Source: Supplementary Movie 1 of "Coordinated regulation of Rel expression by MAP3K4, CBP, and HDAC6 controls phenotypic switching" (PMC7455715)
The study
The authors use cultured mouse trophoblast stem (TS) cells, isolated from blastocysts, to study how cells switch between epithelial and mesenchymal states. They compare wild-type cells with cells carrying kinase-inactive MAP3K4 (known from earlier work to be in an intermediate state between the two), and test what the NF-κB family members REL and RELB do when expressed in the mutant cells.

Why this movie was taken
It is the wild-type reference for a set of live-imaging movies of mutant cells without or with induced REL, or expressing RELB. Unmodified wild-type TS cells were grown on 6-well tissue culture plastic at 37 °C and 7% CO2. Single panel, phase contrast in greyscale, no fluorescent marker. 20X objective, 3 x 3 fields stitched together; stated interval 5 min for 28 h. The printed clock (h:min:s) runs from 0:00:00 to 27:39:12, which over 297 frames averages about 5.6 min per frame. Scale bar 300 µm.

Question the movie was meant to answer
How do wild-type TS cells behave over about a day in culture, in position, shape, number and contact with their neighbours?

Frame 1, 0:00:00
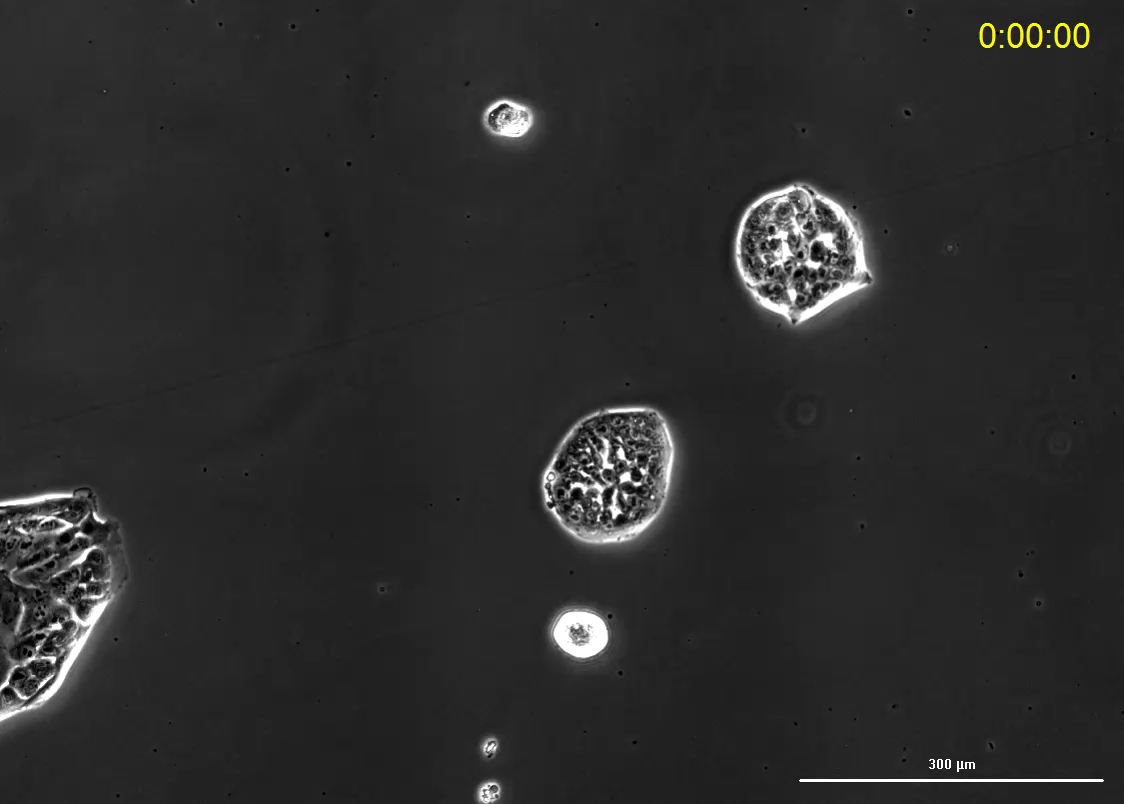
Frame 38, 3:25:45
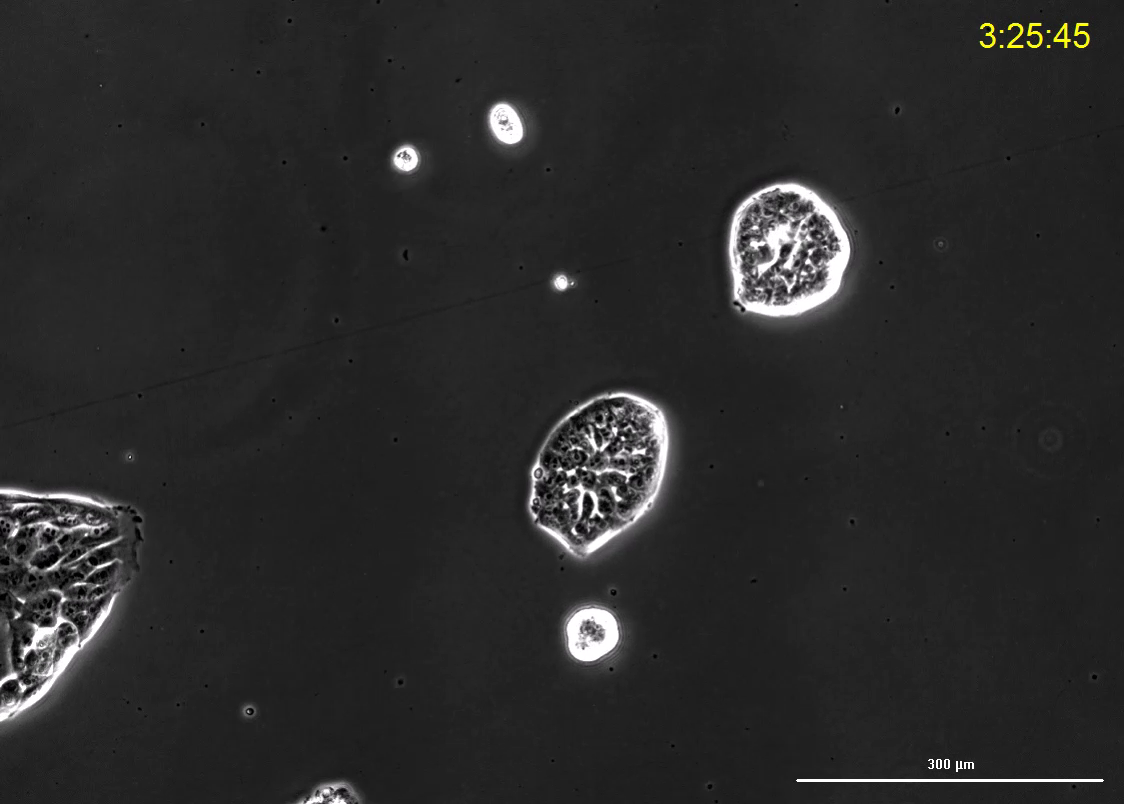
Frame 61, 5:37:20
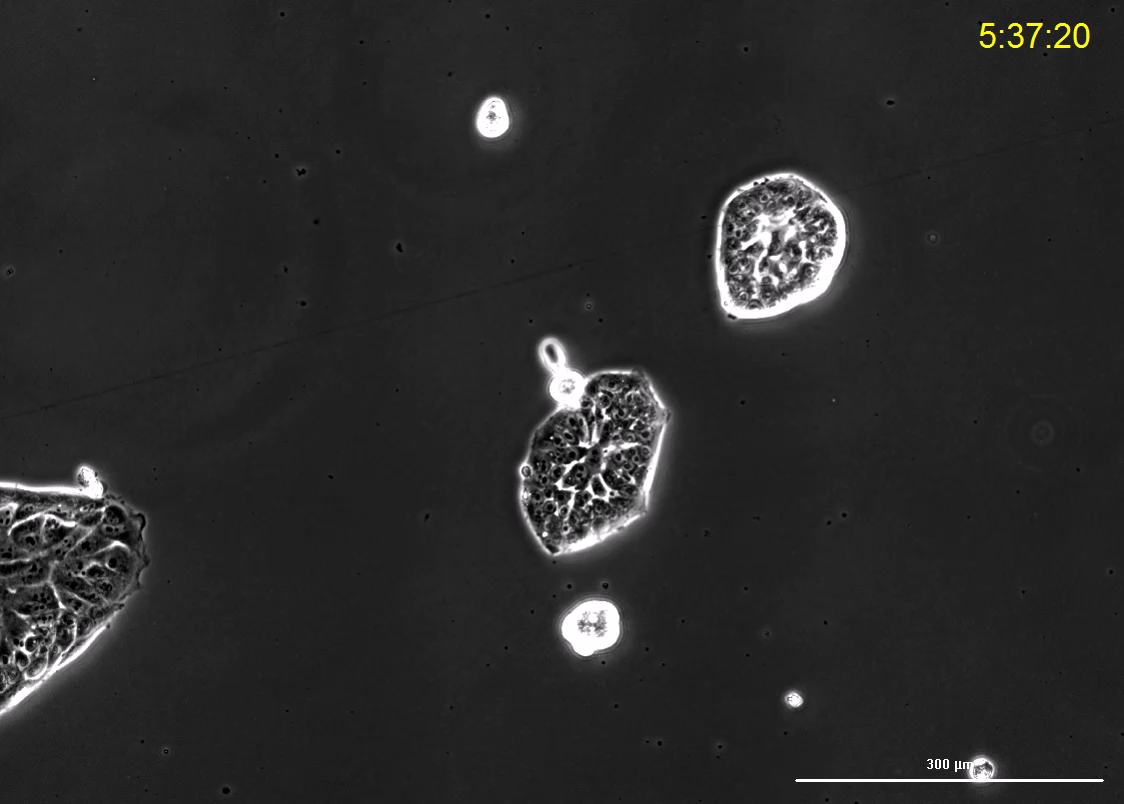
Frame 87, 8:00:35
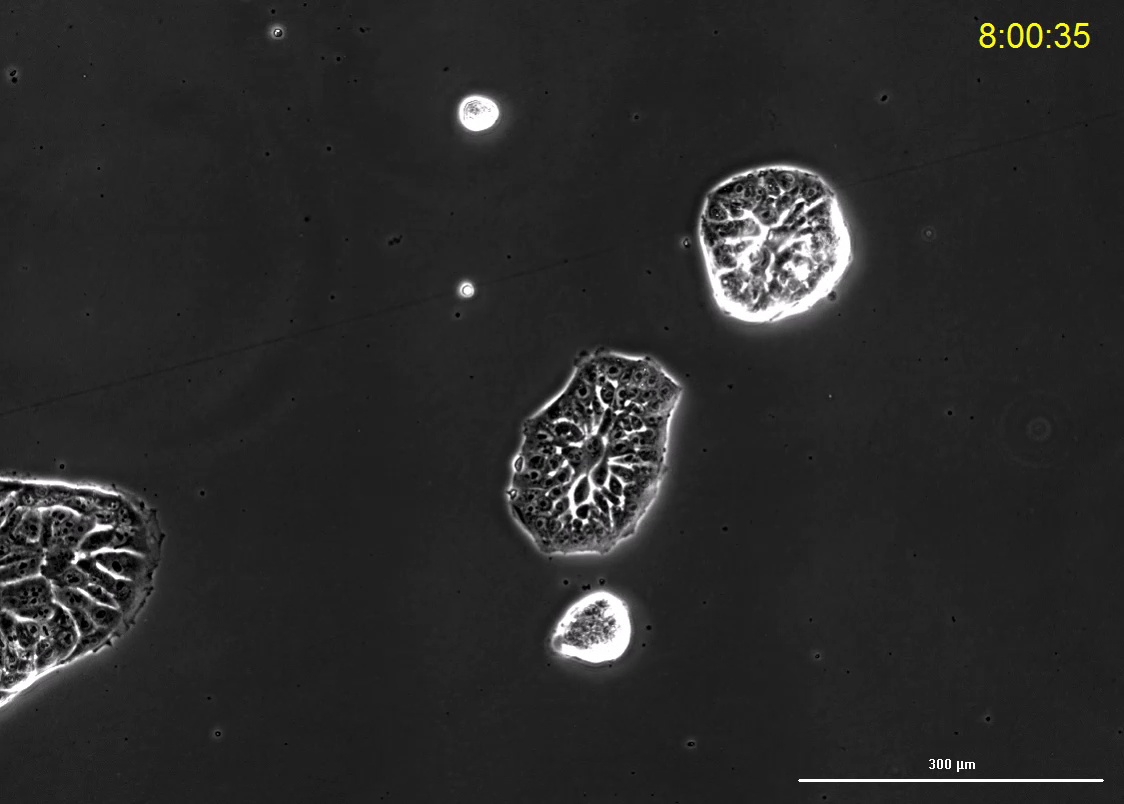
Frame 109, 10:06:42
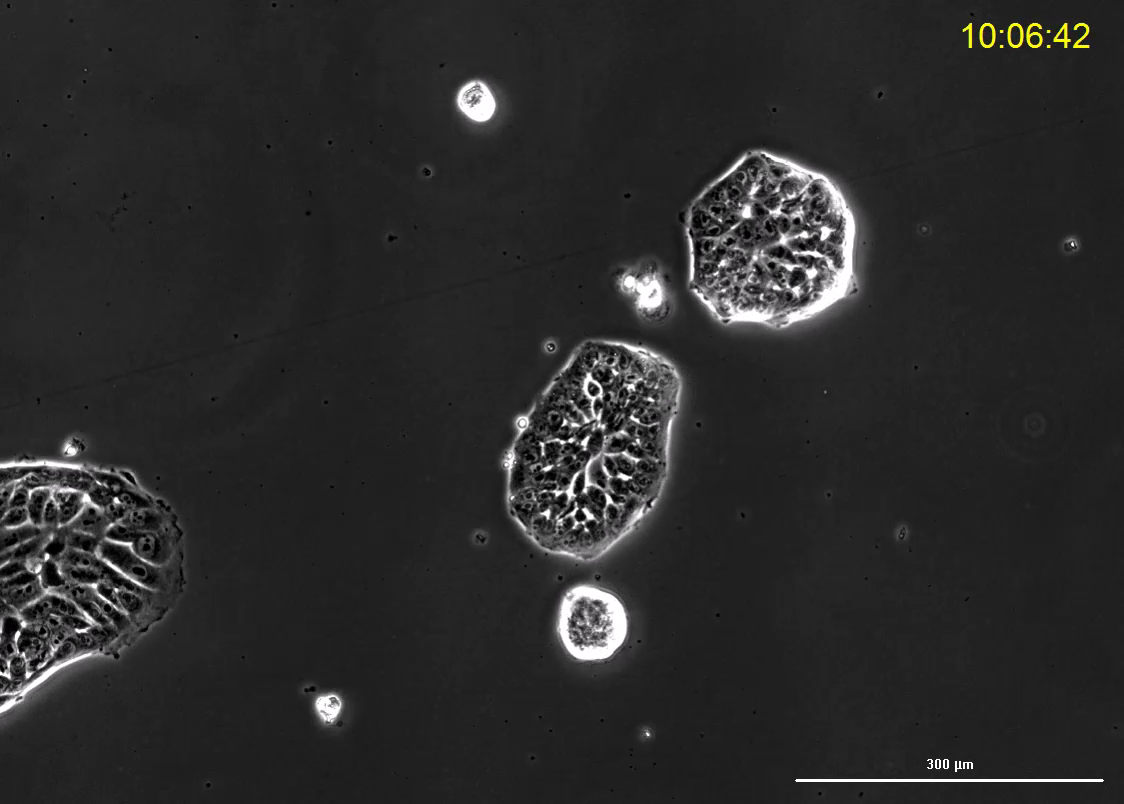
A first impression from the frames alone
Islands flatten at different times in the same medium, roughly in order of how far they already cover the plastic. Frames: the middle island thins its rim and becomes polygonal by about 5:37 at roughly 175-200 µm. The rounder island does so at about 10:06 at roughly 185 µm. The cluster keeps a thick bright rim while widening slowly from about 50-60 to 95 µm, and flattens only after joining a larger sheet. Established: active-wetting models of epithelia predict a size above which traction at the substrate beats contractile and junctional tension. Inference: these wild-type TS islands may sit near such a threshold, so aggregate size, not cell state alone, sets whether they look compact or spread. If so, mutant and wild-type movies should be compared at matched island size.

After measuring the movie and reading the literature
Equally wide cell islands differ in edge brightness
In one movie of mouse trophoblast stem cells, two neighbouring islands lost their thick bright edges at different times, and one kept the brighter edge even when the two were equally wide, so width alone does not explain when these two flattened.

Not tested: height, cell number and force. Phase contrast cannot give them, and a nuclear count failed. The report therefore concerns what two islands and one cluster did, not why.

The first reader saw wild-type trophoblast stem cell islands lose thick bright rims at different times and proposed a size threshold, as in active wetting. The different timing is real. The middle island's rim fell from about 3 px to below 1 px between 5.6 and 7.8 h. The round island's rim stayed near 5 px until about 10 h and reached 2.4 px by 15 h. The cluster kept an 11-13 px rim until it joined the sheet at frames 173-183.

The ordering by covered area fails for the two islands. They began equally wide, 138.6 and 137.4 µm, with smoothed rims of about 1 and 4.6 px. Compared at matched width, the round island had the brighter rim in 11 of 11 bins, and in 65 of 66 comparisons across six measurement settings. The size of the gap is not stable: 1.5-fold at 170 µm, 8-fold at 230 µm, reversed in one setting, and raw values met briefly at frame 9. These are serial frames of two islands, so N is 2. The round island also lost two spread corners and shrank to 132 µm by about 2 h before spreading again. The cluster was thinning before contact.

Some evidence favours size. The smallest aggregate stayed compact longest. In REL-induced cells, one 108 µm island stalled while its 268 µm neighbour grew to 418 µm, though that large island kept a thick rim above the supposed threshold. Movies 2 and 4 could not test it.

My best explanation, inferred, is that these 48 h colonies differ in thickness or history and flatten as they grow. Early slowness in four of four objects fits recovery after transfer, but the large island in Movie 3 grew from the start, and the cluster paused at 8-12 h while the others grew. Width alone is not enough for these two islands; size as a contributor, or a volume threshold, remains open.

The paper shows colony shape only in stills (Figs 3c and 4b, Supplementary Figs 2 and 3) and uses the movie for motility. The nearest known work is size-dependent wetting of carcinoma spheroids (PMC12442610; also). What remains new is only the setting, in one movie. A practical caution survives: compare cell lines at matched colony size and, if possible, thickness.

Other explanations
1. Size threshold in footprint width. FOR: cluster (60-100 µm) stays compact longest; Movie 3 small island stalls while the large one expands; the two wild-type islands each thin at about 175-190 µm, which is the first reader's point. AGAINST: 11 of 11 matched-width bins differ; thin rim of the middle island at 139 µm in frame 1; thick rim at 268-400 µm in Movie 3. About 0.15 as sole rule, about 0.45 as one contributor.
2. Recovery after transfer to the imager. FOR: slow or negative area change in 4 of 4 objects in 0-3.5 h (0.044, -0.018, 0.031, 0.013 per h), faster later. AGAINST: the Movie 3 large island grew from the start; cluster paused at 8-12 h; no handling event is stated. About 0.35 as contributor.
3. Debris or contact. FOR: debris touched the middle island at about 5 h just before thinning; cluster opened at contact. AGAINST: round island became polygonal before merging. About 0.15 for the middle island; likely for the joined side of the cluster.
4. Focus, gain or segmentation. FOR: the ratio depends on the setting and reversed in 1 of 66 comparisons. AGAINST: opposite trends in the same frames; steady background. About 0.05 for the ordering.
5. Proliferation alone. FOR: steady area gain. AGAINST: 7-8 h area doubling looks too quick for division alone (inference; divisions not counted). About 0.1.

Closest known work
Nearest: PMC12442610 (opened): breast spheroids flatten to a monolayer, contractile controls keep a cap, wetting speed rises with spheroid size. Same: flattening of compact epithelial masses, role for size. Differs: carcinoma spheroids freshly placed on matrix, forces measured.
PMC11908352 (opened): spheroid wetting as traction against contractile stress; area growth depends on initial size. Differs in cell type and assay.
PMC11696905 (opened): MCF7 spheroids gain area 3-4 fold in 24 h, set by tension balance. Similar fold gain; differs in cell type and matrix.
The original active-wetting paper on epithelial monolayers was not returned by search and was not read. No trophoblast colony-spreading study was found.
Left as new: only the setting (unperturbed wild-type trophoblast stem colonies) and the retraction then re-spreading of one island.

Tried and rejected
First segmentation merged debris and touching islands; one script gave no output; edge-normalised rim was unstable and was replaced. The replacement was tested over 6 settings: order held in 65 of 66 comparisons, but the size of the difference was not stable, so my earlier "about fivefold" is withdrawn. Nuclear counts were not possible. Movie 3 rims have a brighter background and are not comparable with Movie 1 in absolute terms; within Movie 3 only the trend is used. Cluster outline is not trusted after about frame 173; the left island is cut, so its diameter is a lower bound; a 16 px ring is a large part of the small cluster. After islands touch (about frame 157) the split between them is by watershed, so the 230-240 µm bins are less certain.

